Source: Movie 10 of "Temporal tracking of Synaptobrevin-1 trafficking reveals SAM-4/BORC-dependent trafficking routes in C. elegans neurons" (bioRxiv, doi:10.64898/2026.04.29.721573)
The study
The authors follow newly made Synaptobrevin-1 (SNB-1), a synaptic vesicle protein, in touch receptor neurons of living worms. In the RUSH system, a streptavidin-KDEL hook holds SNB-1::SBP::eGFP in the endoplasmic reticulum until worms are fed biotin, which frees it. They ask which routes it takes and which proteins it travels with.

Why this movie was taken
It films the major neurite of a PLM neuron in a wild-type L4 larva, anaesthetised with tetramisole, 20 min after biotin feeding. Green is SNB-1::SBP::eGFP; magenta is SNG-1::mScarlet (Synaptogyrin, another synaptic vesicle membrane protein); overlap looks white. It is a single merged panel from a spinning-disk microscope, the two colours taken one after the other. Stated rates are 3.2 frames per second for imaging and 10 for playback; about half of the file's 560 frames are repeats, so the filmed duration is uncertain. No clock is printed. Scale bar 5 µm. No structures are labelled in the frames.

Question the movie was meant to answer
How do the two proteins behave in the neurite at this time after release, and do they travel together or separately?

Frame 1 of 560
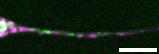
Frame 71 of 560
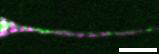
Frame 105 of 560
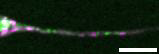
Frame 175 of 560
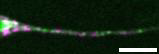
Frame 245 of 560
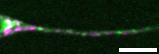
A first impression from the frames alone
An SNG-1-rich carrier moves outward with little SNB-1, ahead of a separate SNB-1 carrier. Seen: an SNG-1-rich patch speeds up to about 14 µm while an SNB-1-rich spot follows about 2 µm behind (clearest at frame 105). That gap is larger than sequential exposure should produce at the traced speeds. By frame 112 an SNB-1 spot lies near the leading patch's position or beyond. Inference: the neuron can move SNG-1 outward in carriers that hold little of the newly released SNB-1. This is more telling than parked SNG-1, because the carrier is actively moving. Older, already exported SNG-1 membrane could look the same, since SNG-1 was never held in the ER.

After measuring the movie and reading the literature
One vesicle protein moves without its newly made partner
In one recorded worm neuron, a patch rich in synaptogyrin creeps outward carrying little newly released synaptobrevin until a faster synaptobrevin carrier catches and passes it; the likeliest reason, untested, is that the patch is older membrane.

First, what could not be tested. No second animal is available: Movie 16, labelled sam-4(0), is pixel-for-pixel this same recording (560 of 560 frames), which also leaves this worm's genotype formally uncertain. The age of the SNG-1 in the patch cannot be read from these files. An unbiased count of SNB-1-poor carriers failed except for the strongest tracks.

The first reader saw an SNG-1-rich patch moving outward with an SNB-1 spot about 2 µm behind. That is correct, as one event. The patch is not a fast carrier: it creeps from px 104 to 112 over frames 88-102, then makes one short run to px 122 by frame 105. The SNB-1 spot is a separate object, coming from px 40 at frame 81 at 1.0-1.4 µm/s; it catches the patch at frames 108-109, passes it and parks just beyond. A blind scan ranks the patch first among moving SNG-1 segments, above every shuffled control (33.5 against at most 24.2).

Channel delay is excluded: it allows at most about 0.4 µm (exposures), and a fixed delay cannot shrink and reverse. Drift is excluded by static neighbours.

How empty of SNB-1 is the patch? Colour is stored at half resolution in 16-pixel blocks, so the channels leak. The traced green/magenta ratio is 0.26-0.27 against simulated leakage of 0.16-0.24. Other measures go the other way: 0.39 in the blind scan and 0.41-0.86 during the pause, depending on baseline. 'SNB-1-poor during the run' is fair; 'SNB-1-free' is not.

Is it general? Of 13 strong moving SNG-1 segments, 3 are SNB-1-poor, representing 2 objects; 10 carry more green. SNB-1-poor segments cluster early (13 of 17, then 2 of 50 and 3 of 40) as green rises, which fits older SNG-1 being joined by arriving SNB-1, but bleaching of magenta and leakage could contribute.

So the interpretation is partly supported. SNG-1 can move with little newly released SNB-1: seen. Why is inferred. Tagged SNB-1 enters the neurite only after biotin, whereas SNG-1 was never held back, so older membrane, perhaps an SNG-1-bearing endolysosome, is favoured (0.65) over sorting.

The paper reports that a minority of released SNB-1 vesicles carry SNG-1 (Figs 1E, 2D, 4D), with about 40% at steady state (S5D). PMC11081264 shows heterogeneous carriers in this neuron. What remains is one well-resolved encounter, plus a duplicated movie the authors should check.

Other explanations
1) Channel delay of one co-labelled carrier: excluded, p about 0.02. Exposure 120 ms, cycle 312 ms: at most about 0.2-0.4 µm at these speeds. The gap is 2 µm, shrinks and reverses; the two objects are traced separately beforehand. The delay itself could not be measured.
2) Compression artefact: 4:2:0 colour with 16-px blocks is real and can hide or fake weak co-content, but not two separate trajectories in brightness. As the whole cause, 0.03; as a reason the SNB-1 content is misjudged, about 0.2.
3) Sorting of newly made SNG-1 away from newly made SNB-1 in the cell body: not excluded, not tested, 0.12.
4) SNG-1-bearing endolysosome (SV-lysosome): compatible with slow, paused motion near the soma (PMC11081264) and with released SNB-1 lacking CTNS-1 at 20 min; about 0.3, overlaps the best explanation. No lysosome marker is in this movie.
5) Push or transfer on contact: the run begins with the SNB-1 carrier still about 2 µm behind. Carrier magenta/green is 0.37 and 0.17 before, 0.28, 0.42, 0.22 after: no clear gain. Against dismissing it: a retrograde SNG-1 streak leaves afterwards (f108-117, -3.3 µm/s, G/M 0.64), and the 0.42 is the highest value. One event cannot settle it.
6) Sample drift: excluded; static spots at px 82 and 94 stay put.

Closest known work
Nearest: PMC11081264 (opened in passages). Same neuron; SV proteins travel in heterogeneous carriers; SNG-1 carriers with and without RAB-3 or CTNS-1 counted at steady state. Same: moving SNG-1 carriers lacking another SV-related protein. Differs: no SNG-1 versus timed, newly released SNB-1 in the passages read.
PMC5716593 (opened in passages): about 39% of mobile carriers co-transport SNB-1 and RAB-3. Same: incomplete co-transport. Differs: no SNG-1/SNB-1 pair found.
PMC9894587 (opened in passages): RUSH of SYT1 and SYB2 in mammalian axons; in the passages read each is followed separately.
PMC13329863 (search result only, a check, not opened): synaptogyrin turnover; a possible way to age SNG-1.
Left as new: one resolved encounter between an SNB-1-poor SNG-1 patch and a released SNB-1 carrier.

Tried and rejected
Frame repeats: none. Movie 16 as mutant comparison: identical file. Cross-correlation for the channel delay: dominated by leakage and slow objects, unusable. Movie 8 as leakage control: 0.24-0.43, contaminated by moving CTNS-1; these values reach those of every SNB-1 carrier measured, so SNG-1 in SNB-1 carriers can be neither shown nor excluded. Blind count with a whole-movie shuffle: failed, null equal to or above real at low thresholds (SNG-1 240 vs 342; SNB-1 341 vs 419). A 60-frame block shuffle works only at high scores (above 21: 13 vs 0, 0, 2, 0), so no overall fraction of SNB-1-poor SNG-1 carriers is claimed. Median G/M of blind SNG-1 segments is 0.92 (score above 11), against a general SNB-1-poor class. Transfer on contact: no clear ratio change. The peak finder lost the SNB-1 carrier in f95-101, 104-106, 109-111; read from profiles in a check.

